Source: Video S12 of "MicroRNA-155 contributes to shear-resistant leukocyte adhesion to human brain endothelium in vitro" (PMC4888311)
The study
The authors raise or lower microRNA-155 in a human brain endothelial cell line, hCMEC/D3, and test how leukocyte cell lines behave on it under flow.

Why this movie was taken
It belongs to the set with inflamed endothelium. The caption says the monolayer was transfected with pre-miR-155, then treated with TNFα and IFNγ (1 ng/ml, 24 h); the file order suggests it could instead be the scrambled pre-miR control. THP-1 human monocytic cells, labelled green with the dye CMFDA, are drawn through the channel. Single fluorescence panel; the endothelium is unlabelled. The small green arrowheads are drawn on, not cells; the caption does not explain them. 10x objective, field 640 × 480 µm. Stated rate 40 images per min (phase contrast and fluorescence), 5.5 min in all: shear 0.5 dyn/cm² for 5 min, then 1.5 dyn/cm² for 30 s. No printed clock.

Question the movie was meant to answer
How do THP-1 cells behave on this endothelium under low flow and when flow is raised, and how many, if any, remain attached?

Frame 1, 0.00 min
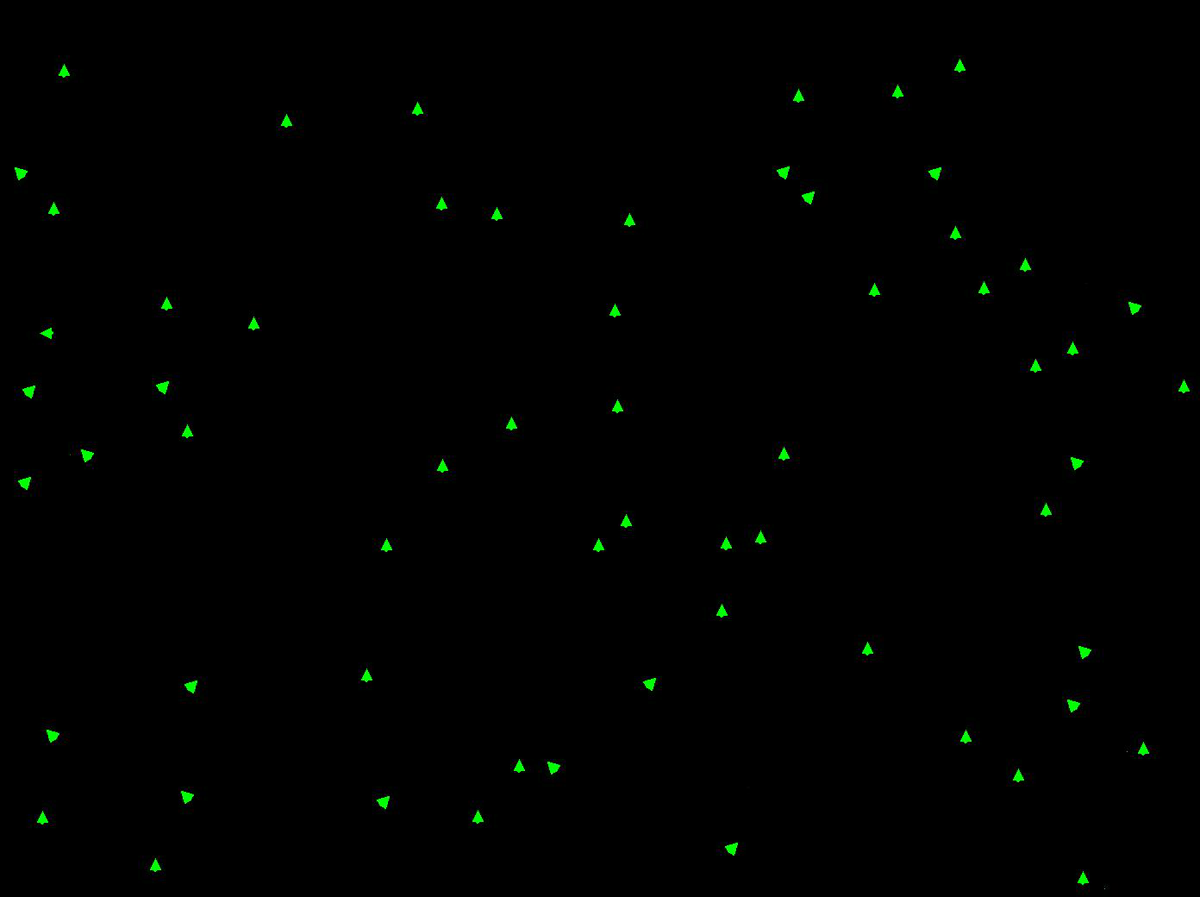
The system is a model of the inflamed blood-brain barrier. A monolayer of hCMEC/D3 brain endothelial cells, unlabelled and so invisible here, lines a flow channel through which CMFDA-loaded THP-1 monocytic cells will be drawn. In other work, TNFα and IFNγ make endothelium display the adhesion molecules VCAM-1 and ICAM-1 and release chemokines. Monocytes bind the adhesion molecules with the integrins VLA-4 and LFA-1, and chemokine signals can strengthen that grip until a passing cell slows and arrests. miR-155 is a cytokine-induced microRNA that could shift this balance, though whether this monolayer received pre-miR-155 or the scrambled control is uncertain.

The low shear of 0.5 dyn/cm² gives THP-1 cells time to form bonds; the later step to 1.5 dyn/cm² roughly triples the drag and tests which bonds hold.

At the start, no THP-1 cell is clearly visible on the endothelium. The roughly 60 bright marks are drawn arrowheads, and between them, even in the close-up, there is no convincing cell-sized CMFDA signal. The monocytes have probably not yet reached this field, so adhesion starts from about zero. The arrowheads may mark where cells will later be attached, but that is a guess.

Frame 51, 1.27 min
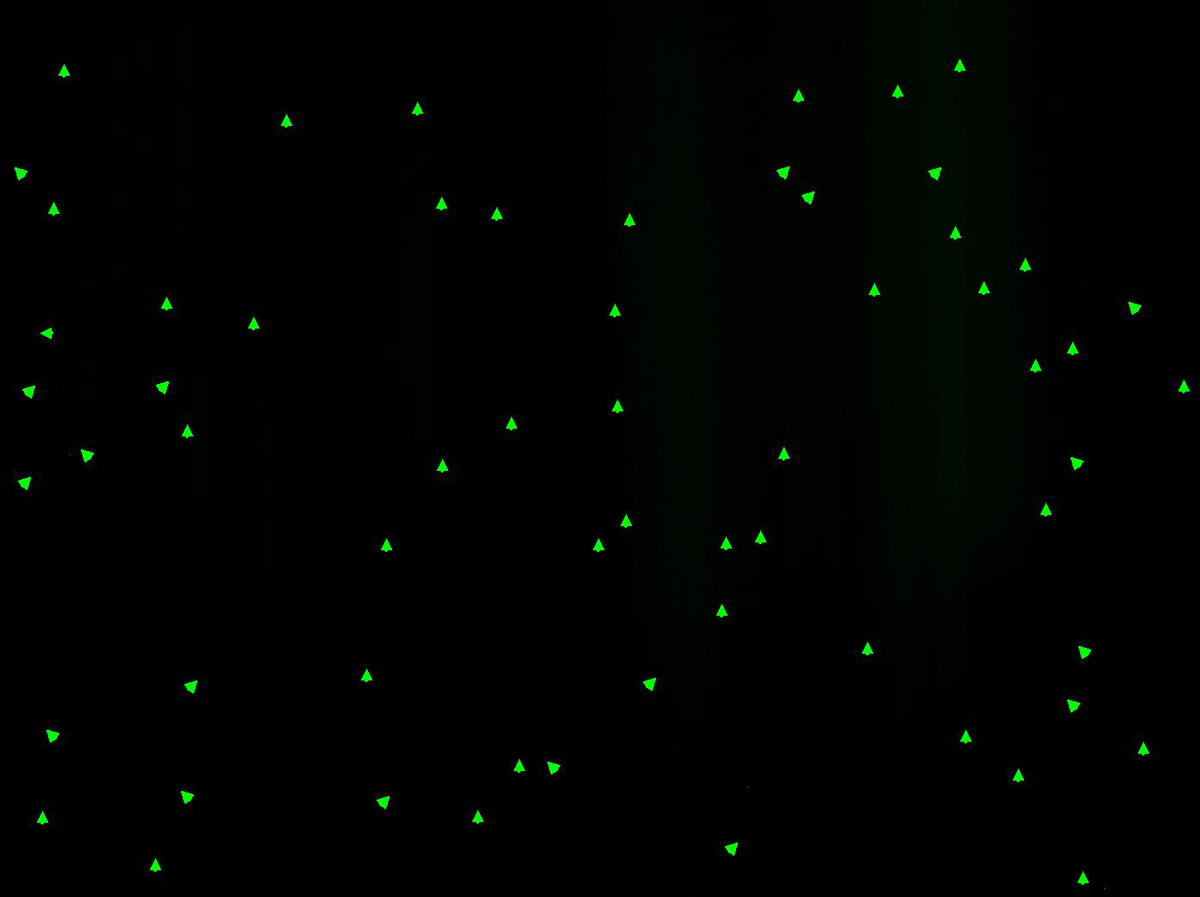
THP-1 cells have now probably reached this stretch of endothelium, but they are passing over it in the stream rather than binding. The CMFDA signal appears only as faint, parallel streaks, some running across more than half the field, as expected if labelled cells travel far during one exposure. The streaks are also several times wider than a THP-1 cell, so these cells are probably out of focus, well above the monolayer, where flow is faster than at the wall and integrins cannot reach endothelial ligands.

A monocyte must first drift or settle to the surface before VLA-4 could engage VCAM-1, if the endothelium displays it. No compact, cell-sized signal rests on the monolayer in this frame, so there is no evidence yet of capture or firm arrest, and no attached cells to count. This early absence probably reflects delivery and says little about how adhesive the endothelium is. Brief contacts between the two frames would be missed.

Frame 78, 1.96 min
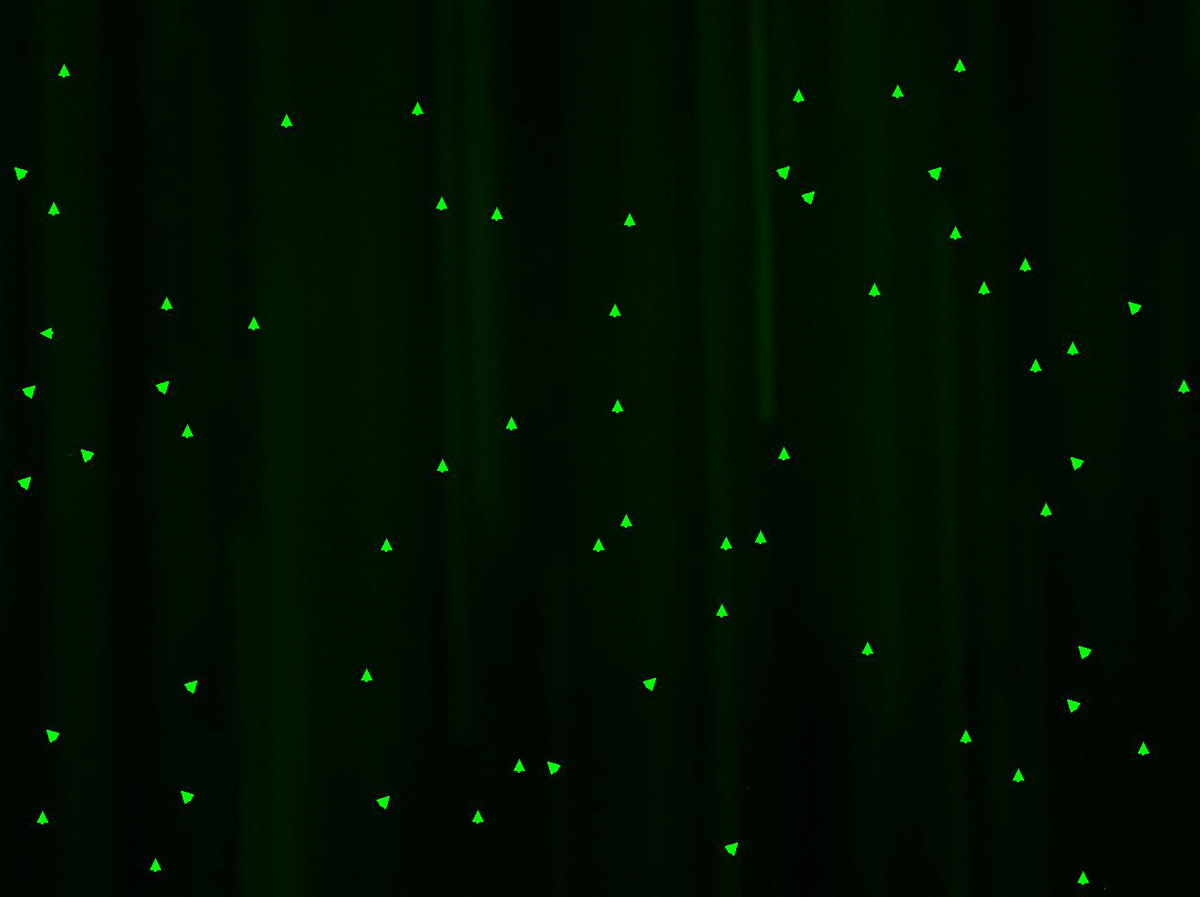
THP-1 cells are now reaching this stretch of endothelium in greater numbers, and a few are probably travelling close to its surface, but none has visibly been captured. CMFDA streaks have multiplied and brightened across the field, strengthening the earlier reading that delivery was limiting. Most remain broad and blurred, as expected of cells high in the stream. A few are narrow, and the sharpest is roughly as wide as one cell, so its source lies nearer the focal plane and probably nearer the endothelium.

Proximity is not yet adhesion. That narrow streak still spans more than 200 µm, so the cell was moving freely or nearly so, without bonds strong enough to hold it. VLA-4 could be making very brief contacts with VCAM-1, but this sampling cannot show them. No compact signal persists at a fixed place, so the attached count remains zero. Contact opportunities are probably rising, making the next minutes a fairer test of the endothelium's adhesiveness.

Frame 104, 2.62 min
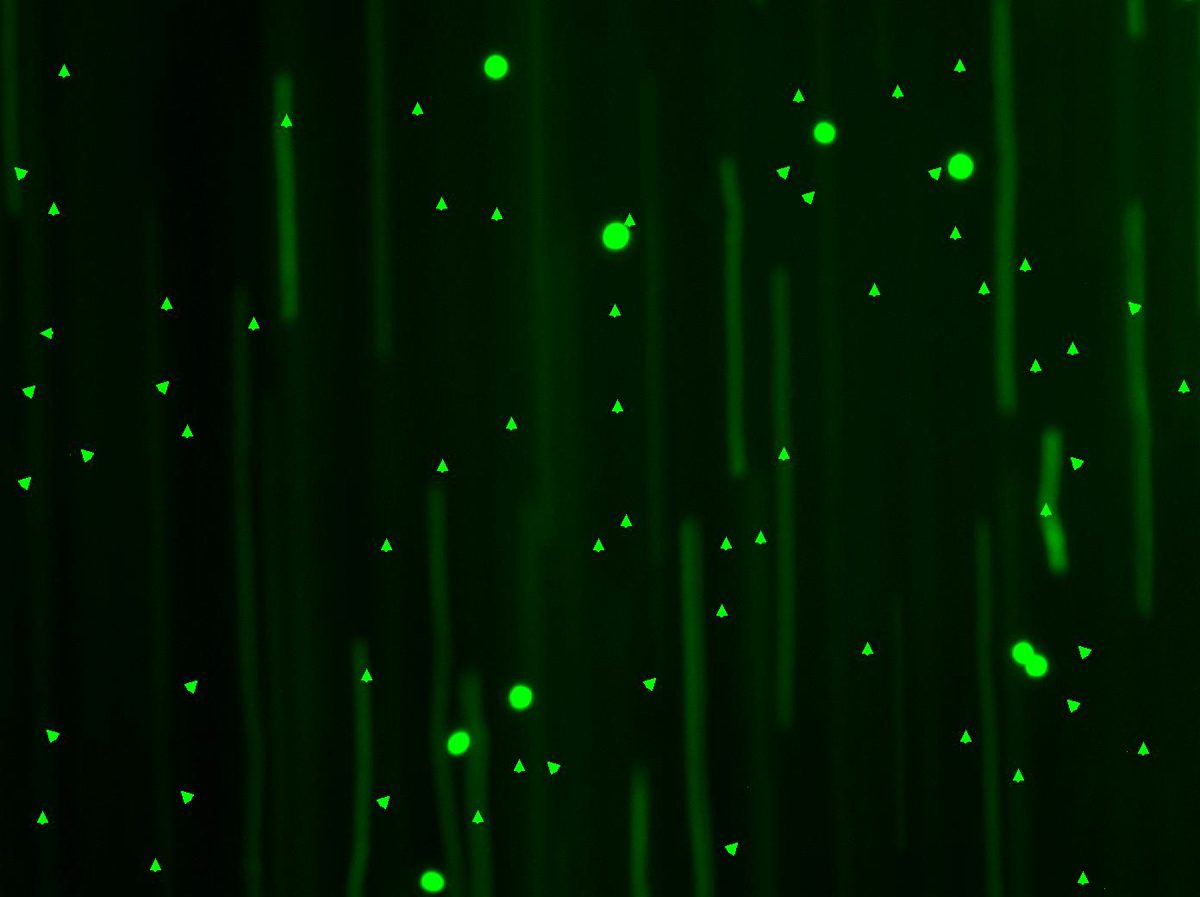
The inflamed endothelium has begun capturing THP-1 cells from the flow: the first stop at about 2.2 min, and the attached count now stands at about nine, including a touching pair. These cells appear round, sharp and about one cell wide, as expected of monocytes held at the surface, while freely moving neighbours still smear into streaks.

Capture is not all-or-none. The earliest cell was gone within about 6 s, so its hold failed or it moved on. The pair creeps downstream and turns at roughly 1 µm/s, probably because bonds break at the rear and re-form in front. Another cell slid several micrometres before stopping, and at least one has not visibly moved since it arrived. The three latest arrived about 3 s ago; two slid roughly 10–20 µm and are already braking, but their hold is still short.

This range fits VLA-4 binding VCAM-1, with chemokine-triggered integrin activation probably firming the grip, though no molecule is seen here. Streaks are also narrower and brighter, so more cells are probably travelling near the wall. Two settled cells lie beside arrowheads, weakly supporting the guess that these mark attachment sites.

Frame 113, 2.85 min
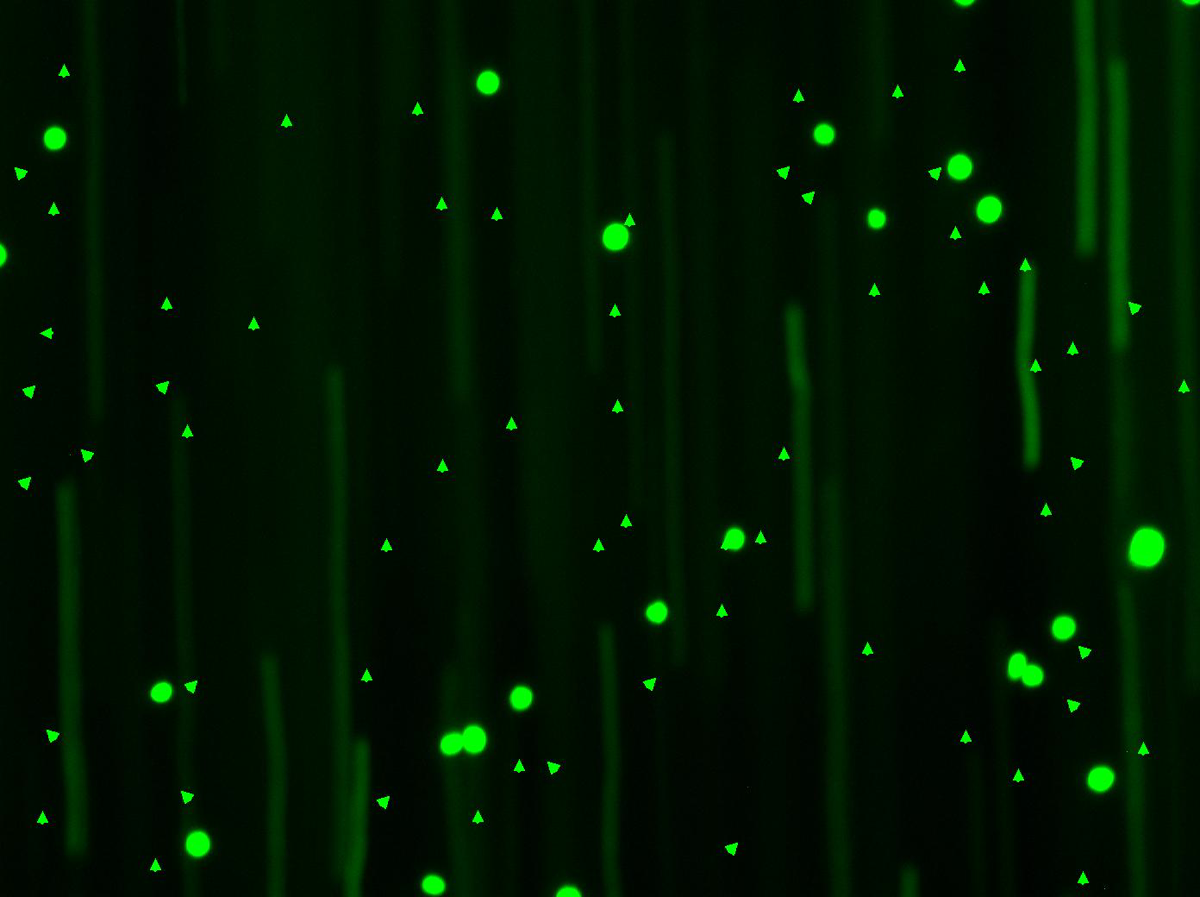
Capture on the inflamed endothelium now far outpaces loss. All nine earlier THP-1 cells remain, and about 15 more bring the total to roughly 24 within 14 s, though newcomers seen only in this frame are unproven.

Many cells brake before they stop. One slid about 18 µm before holding, and the largest cell or clump travelled about 40 µm before slowing to a creep. Another dropped from roughly 8 to 2 µm/s. Bonds probably accumulate as each cell moves, with VLA-4 on VCAM-1 a likely contributor and chemokine-triggered integrin activation firming the hold.

Others settle poorly. What is probably one cell advanced in jerks, speeding up from about 10 to 30 µm/s before slowing sharply to about 3 µm/s in the last 1.5 s. Another paused briefly, then was gone, as if too few bonds formed before the first broke. The touching pair still creeps at about 0.5 µm/s.

A second pair formed when a cell stopped against an attached one, possibly aided by the neighbour's drag on the flow or by cell–cell contact, or simply by chance.

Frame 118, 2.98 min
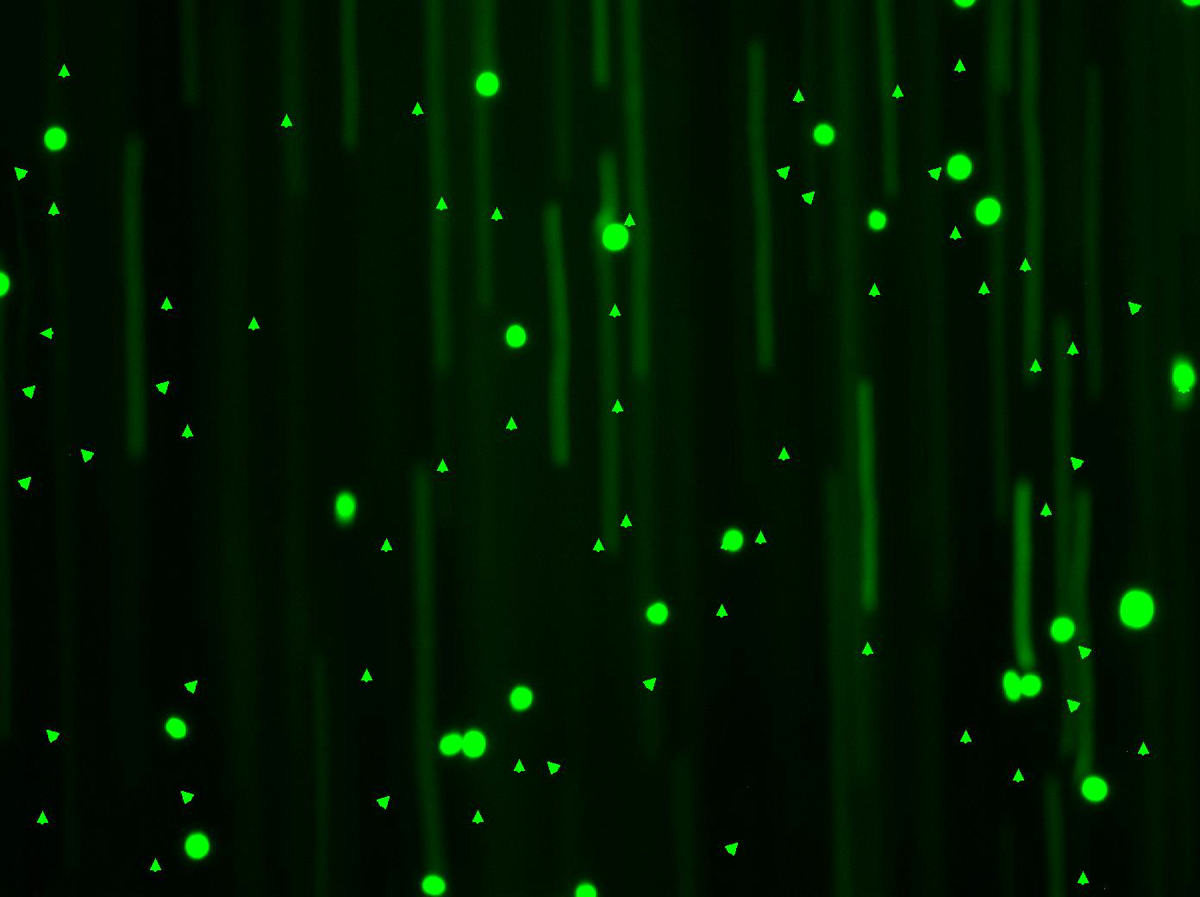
The endothelium keeps nearly all its THP-1 cells, but adds new ones more slowly: the count rises from 24 to about 27 in 8 s. Four are new, two of them seen only now and unproven, and one slipped out of view at the field's downstream edge. With so few events, this slowing may be chance; bare endothelium and passing cells both remain plentiful.

One capture shows braking clearly. A streaking cell stopped abruptly, slid about 16 µm in the next 1.5 s, then only about 4 µm. Another had paused near the same spot seconds earlier and gone, perhaps hinting at a stickier patch. A third stopped elsewhere, but was lost within 1.5 s.

Holding is also reversible without detachment. One attached cell slid about 20 µm, then held again. The largest cell or clump moved about 33 µm unevenly, so its earlier creep was not settling. One pair pivoted to lie across the flow, as if an anchored cell let its partner swing. Most others barely moved, consistent with firmer integrin bonds.

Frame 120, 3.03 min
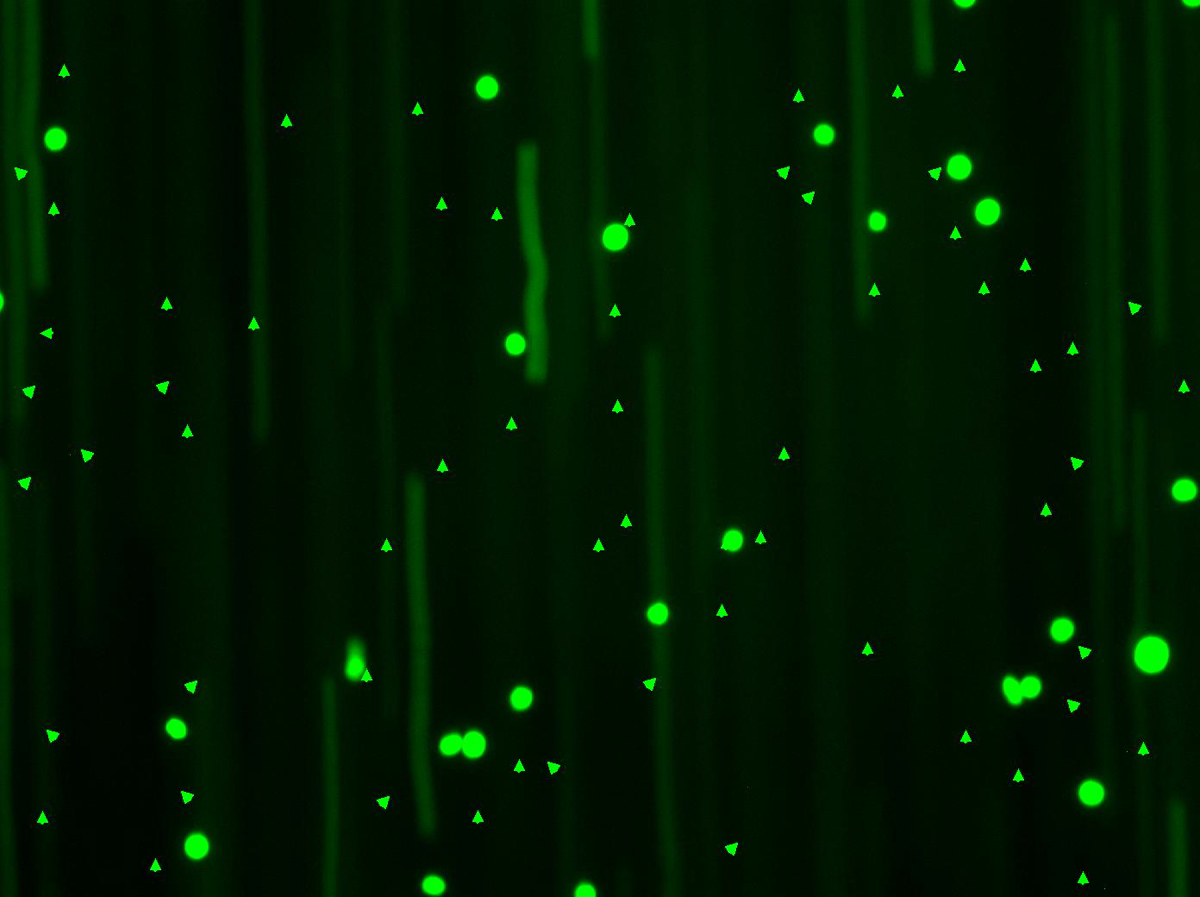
The endothelium holds its population steady over these 3 s: about 27 THP-1 cells remain, with none clearly gained or lost. The interval is too short to call a plateau.

Two mobile cells show different outcomes. One travels about 57 µm in 1.5 s, then only about 3 µm in the next, as expected if enough bonds formed to brake it. The other keeps going at 25–30 µm/s and still smears, so its inclusion in the attached count was premature. It is nevertheless far slower than the streaking cells, so it is probably rolling or being dragged on short-lived bonds; evenly dyed cells do not reveal which.

The largest cell or clump advances about 25 µm, perhaps because its size catches more drag, and a cell at the field's upstream-to-downstream side margin creeps about 9 µm. One partner in a pair shifts a few micrometres, while most cells barely move. Such differences on one monolayer probably reflect uneven integrin activation, ligand density or contact time.

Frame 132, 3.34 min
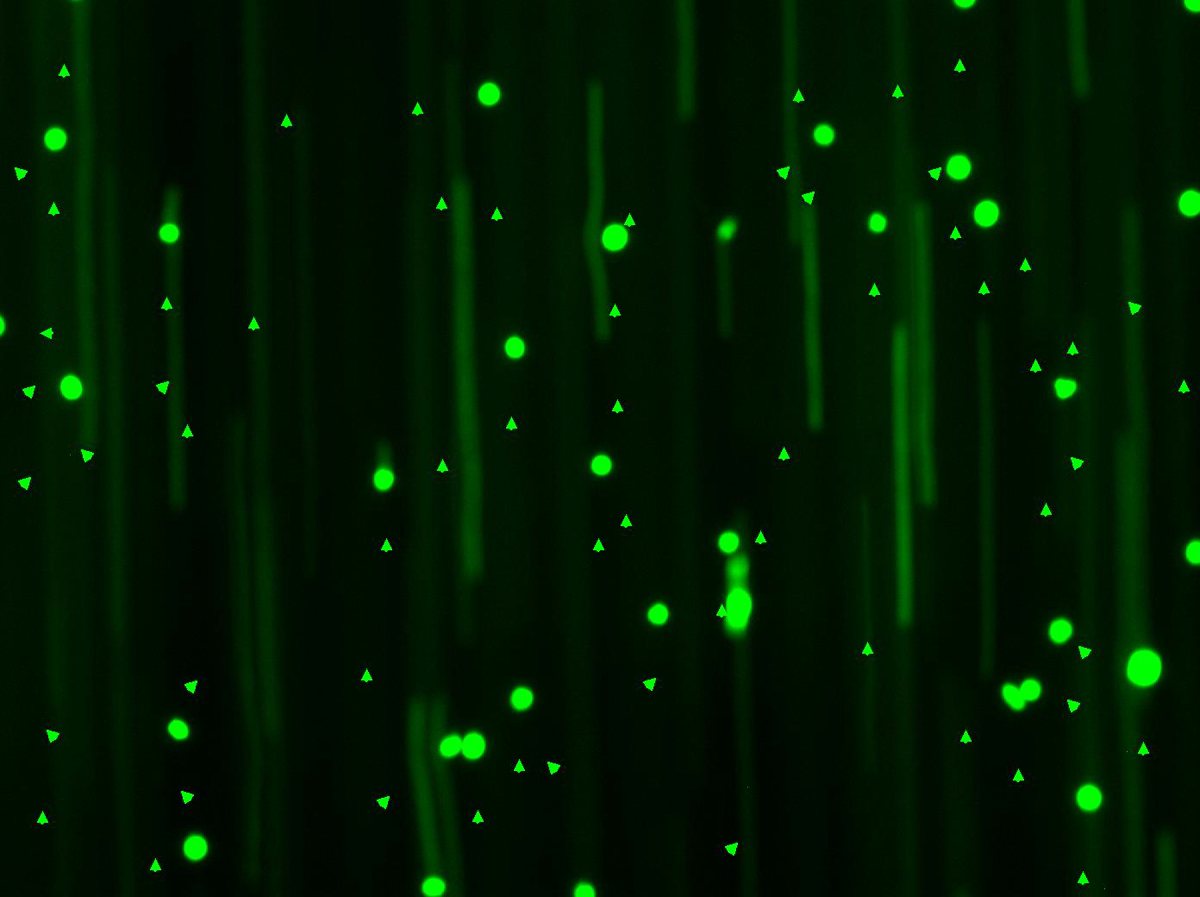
The inflamed endothelium keeps recruiting THP-1 cells while losing almost none, so the steady count was not a plateau. Over 18 s, four newcomers join and remain, bringing the resident count to about 30. Another four are only now stopping or smearing past, so they are unproven. The fast mobile cell is gone, probably released; no firmly held cell leaves. Capture is still slower than in the earlier burst.

Newcomers reach arrest differently. One holds within 3 s and then barely shifts. Another brakes gradually, from about 3 to 1 µm/s. A third advances about 53 µm, speeds up midway and then stops, as if early bonds failed before stronger ones formed. Its angular outline changes orientation as it travels, hinting at rolling, though it could be changing shape.

The largest cell or clump has slowed to about 8 µm over the interval, while one resident still creeps 33 µm in jerks. Firm integrin holding therefore probably coexists with bonds that still break and re-form.

